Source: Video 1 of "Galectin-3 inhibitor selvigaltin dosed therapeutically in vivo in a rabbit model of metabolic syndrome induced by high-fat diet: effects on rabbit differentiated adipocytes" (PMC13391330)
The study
Male rabbits ate a regular or a high-fat diet for 12 weeks; some high-fat animals received oral selvigaltin (0.3, 1.0 or 5.0 mg/kg) in the last four weeks, the others vehicle. Preadipocytes from their visceral fat were differentiated into adipocytes in culture (10 days), and their mitochondria, superoxide and lipid droplets were examined.

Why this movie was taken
It appears to be one of the MitoTracker time-lapses, made to track mitochondrial movement. Which of the five animal groups it shows is not stated. Green is MitoTracker Green, which labels mitochondria in live cells. Single panel, widefield fluorescence, probably the 63x oil objective. Series lasted 180 s; the methods give both 15 s and 5 s intervals, and the 13 frames fit 15 s. No clock or scale bar is visible.

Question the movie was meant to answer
What shapes do the mitochondria have, and how, if at all, do they move or change in shape or signal over about three minutes?

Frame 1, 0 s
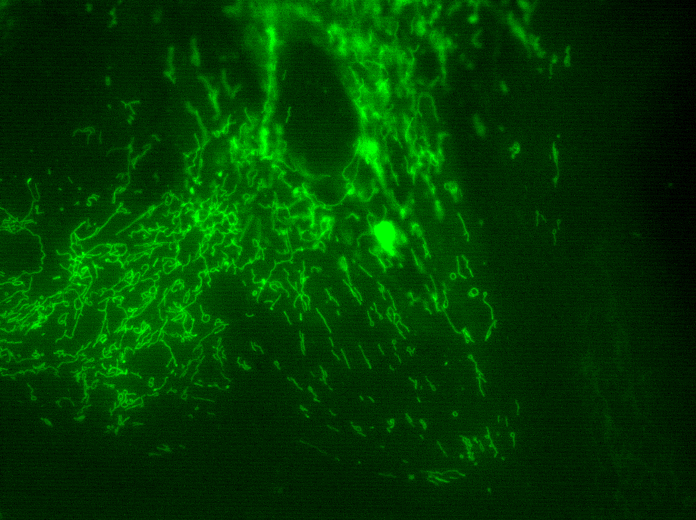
These are cells from rabbit visceral fat, differentiated toward adipocytes, and their mitochondria carry MitoTracker Green. The dye binds mainly to matrix proteins, so it reports where mitochondria are and what shape they take more than how strongly they are energised. In other mammalian cells, motors carry mitochondria along microtubules while fusion and fission set their length. In adipocytes they also supply ATP and oxidise or help build fat, and a metabolic load can shift them toward fragmentation and superoxide production. The series asks how much of this remodelling occurs in three minutes; the animal's diet and treatment are unknown.

At the start the mitochondria are mixed in form and regionally organised. Mitochondria surround a dark oval, probably the nucleus though a large lipid droplet is possible, and blur where the cell is thicker. To one side, long, winding and perhaps branched filaments form a dense mesh, which may belong to a neighbouring cell. Toward the thin periphery, short separate rods lie roughly parallel, as if on cytoskeletal tracks. A few are small rings, either curled or self-fused mitochondria, a shape linked elsewhere to stress. One intense clump beneath the oval could be packed mitochondria, rounded debris or trapped dye. A single frame cannot show movement, fusion or fission.

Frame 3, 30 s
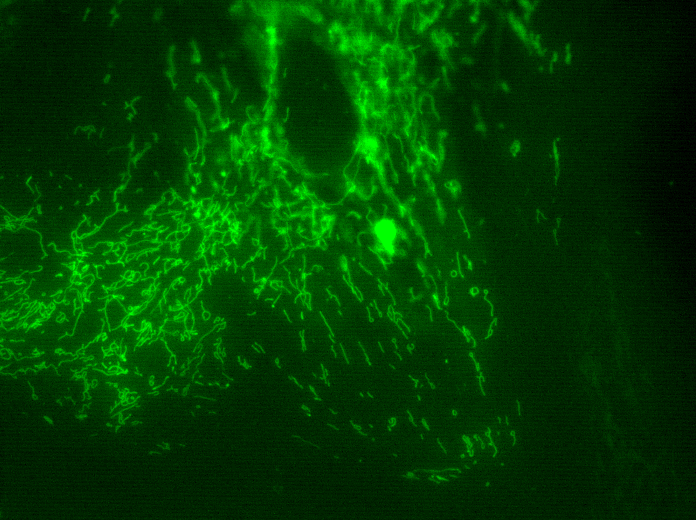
Over these 30 s the mitochondria flex locally and some lose contacts, but the network keeps its layout. In the dense mesh, filaments bend and slide past one another so that individual crossings rearrange, while the mesh as a whole stays where it was, apart from a slight shift of the entire field. At the far edge of the mesh, a long curved mitochondrion parts from the filament it met at its end. Both ends stay sharp, so a break or the parting of two touching mitochondria fits better than a tilt out of focus. Below the dark oval, a filament rising from a bright knot at the mesh edge is continuous with an oblique strand until 15 s, and the two have separated by 30 s.

The peripheral rods mostly hold their positions and alignment, although a thin filament at the outermost tip lengthens along the cell margin. This fits mitochondria tethered to the cytoskeleton and tugged by opposing motors or by moving microtubules, with little sustained transport. Fusion and fission cannot be scored reliably where filaments overlap and frames are 15 s apart.

The clearest peripheral rings persist, so they last longer than a momentary curl. The intense clump also stays put, and MitoTracker signal shows no obvious overall loss.

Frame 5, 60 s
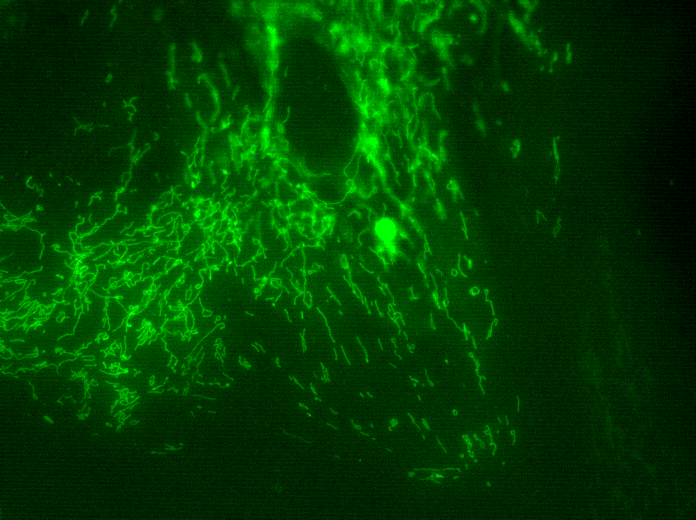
Over this interval the mitochondria again reshape locally while the network as a whole goes nowhere, and several now change form individually. At the outer fringe of the dense mesh, a small mitochondrion bends from a nearly straight form into a C-shaped hook by 60 s. Curling of this kind could be how some rings begin, although this one has not visibly closed. Along the mesh edge facing the peripheral rods, a looped group gives way to a long, straighter filament, as if pulled out along a track by motors. Both changes could also include tilting into focus.

Across the open gap at the far edge of the mesh, the free end of one filament touches the curved mitochondrion opposite at 45 s and has withdrawn by 60 s. Because both are sharp and isolated, this is the clearest brief contact, though without evidence of matrix mixing it need not be fusion. Beside the dark oval, two blurred neighbours come into apparent contact by 45 s and still touch at 60 s, but overlap in depth looks the same there.

The rods in the thin periphery and the clearest ring hardly move, consistent with stronger anchoring or fewer active motors there.

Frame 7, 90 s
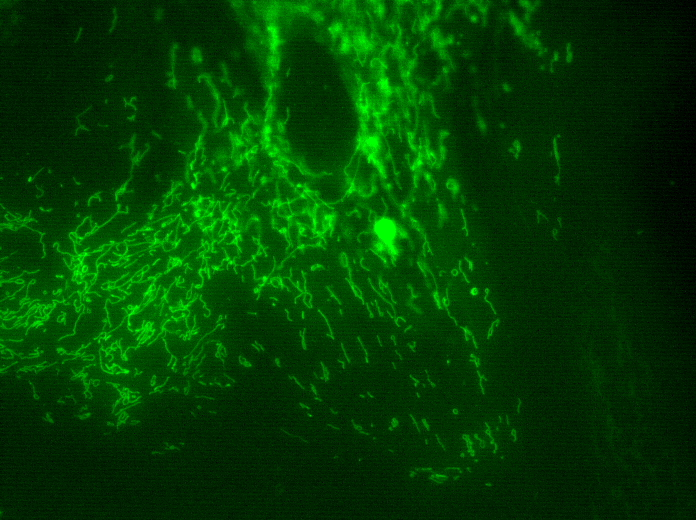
Individual mitochondria now change form abruptly and several contacts end, while the network's overall layout still holds. The clearest peripheral ring, still hollow at 75 s, is a compact, filled bright body by 90 s. Its outline is about a quarter smaller, but its total MitoTracker signal is not reduced, so the dye-filled matrix has probably gathered into a smaller area. A cup-shaped mitochondrion that turned could look alike, since in uncoupled cells most apparent rings proved to be indented spheroids [PMC5762872]. Its neighbours stay sharp, so a general focus shift is less likely, and two other rings persist. The hook at the fringe of the mesh opens out without becoming a ring.

Along the cell's outer flank, a thin strand that joined a looped rod to a bright cluster is interrupted by 75 s and not restored at 90 s, and a chain of rods just beyond it also comes apart. These pieces are well isolated, so they are better fission candidates than crossings in the mesh, although touching mitochondria could simply have parted.

Beside the dark oval, the contact made by 45 s has ended. Below the oval, a filament loses its T-shaped junction with the oblique strand, whose free end now touches a filament rising from the mesh edge. The other thin-periphery rods again move little.

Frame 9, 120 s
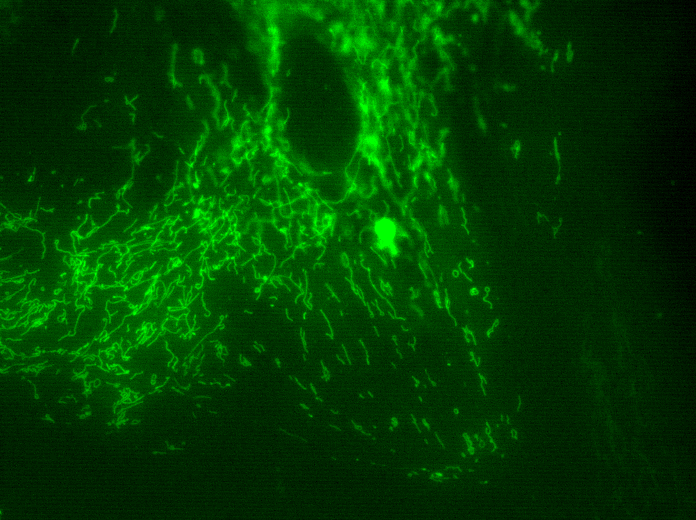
Mitochondria keep remodelling in place, and the contact made by the oblique strand below the dark oval proves short-lived. Its lower end still touches the filament from the mesh edge at 105 s, but by 120 s a gap has opened. The strand's free end stays near the same place, while the other filament curves away. Bending apart explains this better than retraction or transport, so earlier pulling along a microtubule need not have delivered the mitochondrion anywhere.

In the periphery, the compact body left by the former ring has not reopened, which argues against a momentary tilt. A wavy mitochondrion beside it shortens, pulls away from the rod it touched below, and the small loop at its head opens wider; the ring on the other side stays open. The flank strand remains interrupted.

At the outermost tip, the long filament along the cell margin is now a row of beads and short pieces, with only a faint line beyond them. This may be fragmentation or sliding at the margin, but the signal is weak. Most other peripheral rods stay aligned and nearly still.

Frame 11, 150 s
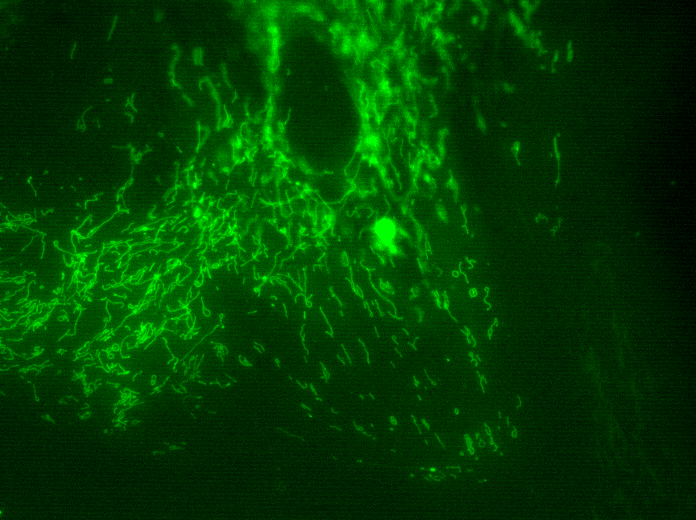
Tethered mitochondria keep changing shape and making loops while the overall network stays put. Below the dark oval, the curved filament seen at 120 s swings its tip toward the oblique strand by 135 s and is straightening by 150 s. It remains rooted at the bright knot on the mesh edge and has not yet closed the gap. This suggests reaching and bending about a fixed base, perhaps driven by motors or moving microtubules.

Nearby in the mesh, a mitochondrion that ended in a fold at 120 s has a looped, lollipop-like end by 150 s. Elsewhere, loops can form by curling or by a tip fusing to its own side; the movie cannot separate these. Below it, a folded peripheral rod begins to unfold into a thinner, winding thread.

The compact body widens again and shows small dark gaps, but its centre stays as bright as its rim, so no single open hole has returned. It may be a coiled or twisted ring. Its ring-shaped neighbour persists. At the outermost tip, a compact bright body has appeared beside the shorter pieces, while the faint marginal line is still just detectable. Most peripheral rods still barely travel, and the flank strand is still interrupted.

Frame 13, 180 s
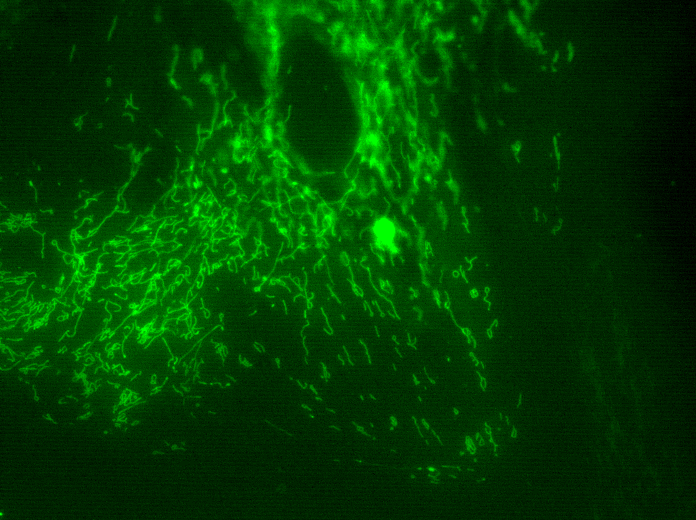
Along the cell's outer flank, mitochondria now rejoin where they had parted. The thin strand that was interrupted from 75 s again links the looped rod to the bright cluster by 165 s, and it persists at 180 s. A fission followed by refusion of the same pair would look like this, a pairing common in HeLa cells [PMC3359327]. Touching ends that parted and met again would look the same without evidence of matrix mixing. The chain of rods just beyond stays separated, so not every lost contact is restored.

Below the dark oval, the filament rooted at the bright knot straightens, lengthens and touches the oblique strand again by 180 s. On a neighbouring filament a side spike bends back into a loop, again by curling or self-contact. The folded rod beneath has opened into a long winding thread. At the outermost tip the beads and the compact bright body remain. The open ring persists, while the compact body has not regained a single hole.

Over three minutes, then, mitochondria bend, loop and exchange contacts while the network neither travels nor visibly collapses. With diet and treatment unknown, this cannot be assigned to metabolic load or selvigaltin.

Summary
Mitochondria in these rabbit fat-derived cells form regionally distinct populations that remodel locally without relocating. At 0 s, winding filaments make a dense mesh, separate rods lie roughly parallel in the thin periphery, and blurred mitochondria surround a dark oval, probably the nucleus. This layout lasts to 180 s. Within it, filaments bend, slide and trade contacts. Below the oval, a strand joined to a filament at the mesh edge parts from it by 30 s, touches again at 90–105 s, separates by 120 s and meets it once more at 180 s. At the far mesh edge, a contact is made at 45 s and gone by 60 s. A peripheral ring becomes a compact body by 90 s without losing signal; it later loosens but does not reopen to one hole. Along the outer flank, a thin strand is interrupted from 75 to 150 s and restored by 165 s. Tethering, with intermittent pulling by motors or moving microtubules, probably explains this, as in other cells [PMC10008531], but neither is labelled. MitoTracker signal stays nearly constant.

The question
The movie answers the question partly. It clearly shows the shapes: long, winding, perhaps branched filaments, short rods, and a few rings and hooks (0 s). It also shows that mitochondria mostly bend, curl, slide and exchange apparent contacts, with little sustained travel (compare 0, 90 and 180 s). The best individual cases are the ring's change (75, 90, 150 s), the brief contact (30, 45, 60 s) and the flank strand's loss and return (60, 75, 150, 165 s). Fusion and fission remain unproven, because no matrix mixing is followed and frames are 15 s apart. Signal is stable, but MitoTracker Green cannot establish membrane potential. One movie of unknown group says nothing about diet or selvigaltin.

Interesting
1. Some mitochondria end in open loops late, including at the outer rods and below the oval (150–180 s), but others were looped at the start. A simple count of enclosed loops did not rise, although it misses faint ones. A light-induced trend is therefore a guess, and in fibroblasts light-induced beading appeared with red mitochondrial dyes but not MitoTracker Green [PMC11853634]. Count loops blind while varying light dose, with confocal z-stacks and a superoxide reporter.

2. Peripheral rods keep their arrangement better than mesh filaments (image correlation over 180 s about 0.58 against 0.43), but those at the outermost tip change most (about 0.31). Stronger anchoring or fewer motors could hold the middle rods, while an active cell margin could disturb the tip. The difference is moderately sure, the cause a guess. Track all three regions with labelled microtubules and actin, then depolymerise each; photoactivatable matrix GFP would show whether contacts exchange contents.

3. Beyond the outer flank, very faint, roughly parallel strands persist throughout, perhaps mitochondria of a neighbouring cell. They could reflect low mitochondrial mass, poor dye retention or a different focal plane. Confidence that they are mitochondria is low. Z-stacks, TOM20 staining, a dye-efflux inhibitor and an adipocyte marker would separate these and test for differences in differentiation.

